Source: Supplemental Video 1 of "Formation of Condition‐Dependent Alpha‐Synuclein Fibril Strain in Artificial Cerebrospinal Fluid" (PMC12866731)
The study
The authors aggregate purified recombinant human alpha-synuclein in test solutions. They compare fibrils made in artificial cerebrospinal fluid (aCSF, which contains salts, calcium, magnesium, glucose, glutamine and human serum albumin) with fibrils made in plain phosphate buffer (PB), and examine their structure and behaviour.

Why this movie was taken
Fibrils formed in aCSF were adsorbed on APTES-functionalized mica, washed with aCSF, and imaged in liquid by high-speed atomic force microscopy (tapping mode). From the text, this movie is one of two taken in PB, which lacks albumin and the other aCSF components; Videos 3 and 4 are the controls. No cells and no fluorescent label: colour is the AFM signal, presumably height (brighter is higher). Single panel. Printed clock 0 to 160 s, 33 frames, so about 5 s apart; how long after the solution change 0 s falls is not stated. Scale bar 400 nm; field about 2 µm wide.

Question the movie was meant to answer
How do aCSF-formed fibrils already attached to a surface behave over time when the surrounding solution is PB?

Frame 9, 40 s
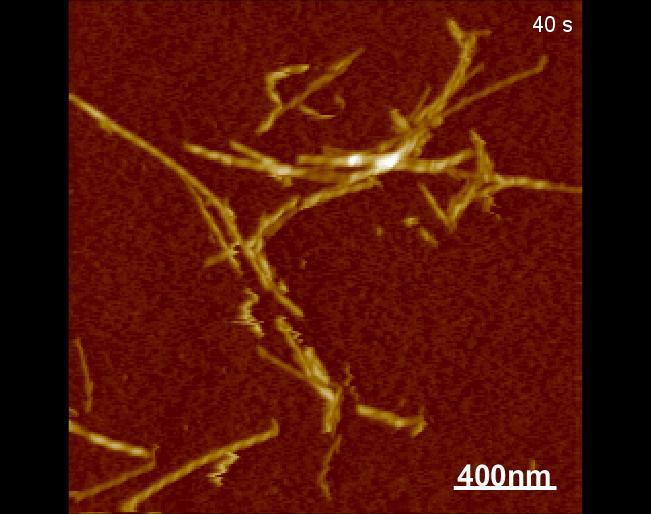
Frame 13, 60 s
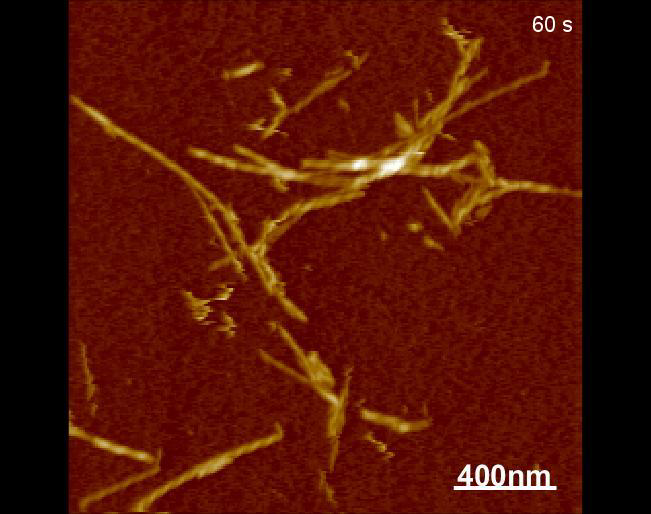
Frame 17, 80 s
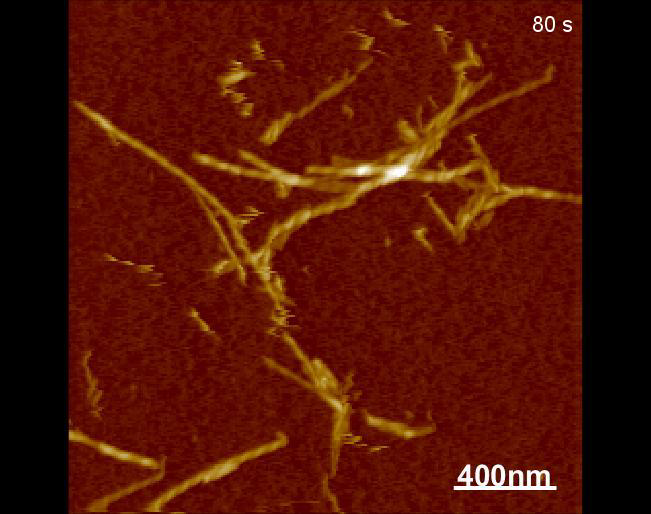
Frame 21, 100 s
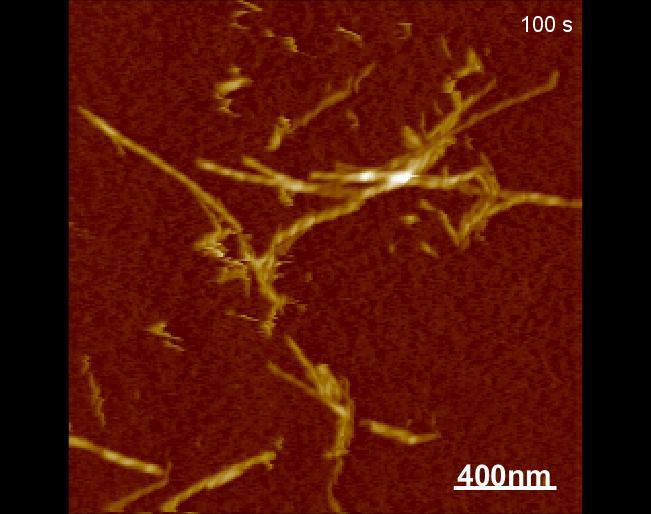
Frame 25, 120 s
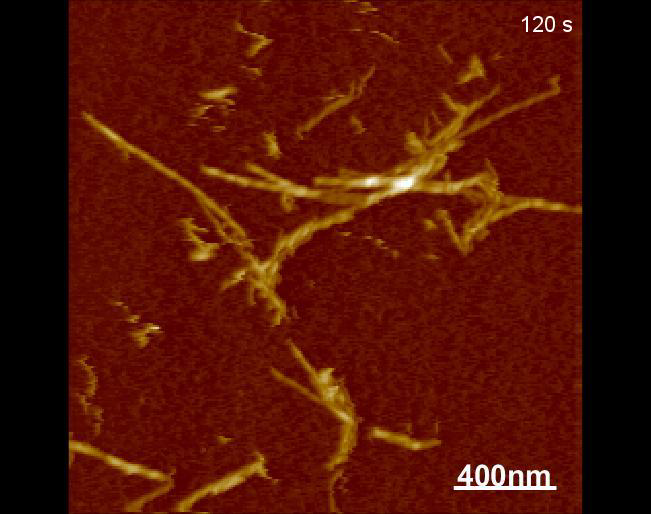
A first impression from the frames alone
Fibrils part at discrete sites into straight rods, as if built from short segments joined by weak junctions. Seen: a rod lies apart from the upper fibril by 50 s, a thick lower segment tilts and comes free by 110 s, and a short rod lies below the parted end of the long left fibril at 130 s. Parents stay straight. Several pieces hinge sharply before leaving. Inference: fibrils formed in aCSF may be end-to-end or overlapping assemblies of shorter fibrils, with PB or force acting on junctions instead of cores. Overlapping fibrils deposited by chance, or lateral partners peeling off, would look similar.

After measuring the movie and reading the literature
Fibrils shed rods; weak joints not shown
In one movie of Parkinson's-protein fibrils lying on a surface in plain buffer, one clear rod that seemed to be cut from a fibril had been lying alongside it, and three followed fibrils lost length at places that could not be told apart from random sites.

Tests that would decide the matter are missing: varied tip force, calibrated heights, and many more breaks. What follows is one field in one movie.

The first reader suggested that aCSF-grown alpha-synuclein fibrils part at weak joints into prefabricated segments. Of three named examples, one is misread. The free rod above the upper fibril already lies beside and on it at 0 s; it slides off, folds into a V at 40 s and is apart from 50 s. Its parent stays about 550 nm long through 105 s, and only the cross-section under the rod falls.

The second is real: the thick lower end hinges and leaves at 105-110 s, shortening the fibril from 547 to 420 nm. This happens at an initial brightness step beside a branch, as an overlap or a true join would.

In the third, the long left fibril opens near its fork and then loses more length, from about 660 to 330 nm in 25 s, with a pause near 600 nm and one large drop. The lower-left fibril recedes from 709 to 520 nm. Until frame 27 the left fibril carries a 64 nm modulation of little-changed size, near the paper's pitch. It looks dimmer afterwards, so unzipping is not excluded for the last frames.

Ten end positions on three fibrils showed no significant preference for low spots (mean percentile 0.40, p = 0.15). Four of ten fell in the lowest fifth, which leans towards the first reader; the test is small, non-independent and had no positive control. Rod lengths were broad.

One bright rod travels about 350 nm along the lower-left fibril in 50 s and then lies flush against it for about a minute, showing how a separate rod can pass for a segment. Debris collects on the left. That the tip drives this is inferred.

In the second PB movie bundles fray, but isolated fibrils mostly stay intact, so axial loss is clear in one of two PB movies. Neither of two aCSF controls breaks up; they are other fields, already mostly short rods, so a solution effect is suggested, not proven here.

The paper reports this separation, shows the movie in Figure 4E and calls it fragmentation. I found no analysis of break sites there. Fragmentation of alpha-synuclein fibrils is known, and lateral stacking and false branch points have been seen by HS-AFM.

Conclusion: rods and length loss are partly confirmed; weak junctions are not supported, though not excluded. Lateral detachment plus ordinary fracture, perhaps assisted by the tip, is enough.

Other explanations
1. Short segments joined by weak junctions (first reader), about 15%. For: the height step under one break; 4 of 10 ends at low spots; pauses; straight pieces that hinge. Against: one named example is lateral; p = 0.15; uninterrupted 64 nm modulation through the region later lost; piece lengths 60-156 nm. An aligned junction would be invisible at about 8 nm native pixels and a 24 nm tip.
2. Two-filament fibrils unzipping into single filaments (compare the paper's 1:9 two- to one-filament result after seeding in PB), about 13% as the main process here. For: a side rod peels off; left-fibril brightness falls 118 to 108 and looks dimmer after frame 28, as it loses length. Against: its period and most modulation persist to frame 27. Frames 28-33 not tested.
3. Tip damage or sweeping without a solution effect, about 6%. For: leftward debris bias, streaky mobile pieces, mostly intact isolated fibrils in PB Video 2. Against: 0 of 2 aCSF controls break up; but these are other fields, already mostly short rods, and force is not reported.
4. Drift or display artefact, 1%: frame-to-frame correlation 0.94-0.99 for the frames printed.

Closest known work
Nearest: PMC12866731 (source, opened): same movie, same fragmentation in PB. Left over as new: only the per-fibril reading (one side rod, end positions, break-site test), which is descriptive.
PMC9138312 (opened in passages): alpha-synuclein fibril fragmentation by AFM, length dependent and different between variants, with clusters; differs in sonication and dried snapshots.
PMC2951901 (opened in passages): HS-AFM of lithostathine; lateral association, stacking and false branch points; differs in protein and in showing growth. It reports no tip-driven sliding, unlike my inference here.
PMC7492994 (not opened; search entry): theory and imaging of amyloid division.
PMC13237733 (not opened; search entry): sonication-induced fragmentation and partial dissociation of alpha-synuclein fibrils.
My 7 searches gave no paper on alpha-synuclein fibrils as weakly joined segments released by a solution change.

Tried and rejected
Video 2 lost/new coverage: first registration failed at the view jump near frames 16-18, and after repair the values still rose steadily where the images look static, so only the visual reading is used. Break sites at twist minima: two left-fibril ends (598, 331 nm) lie near minima (594, 341), but lower-left ends (640, 580, 554, 522 nm) do not follow consistently; no rule claimed. Segment length as a multiple of the pitch: lengths too broad, detections repeat across frames and jitter biases them. Colour is not calibrated; brightness is only a relative height proxy.

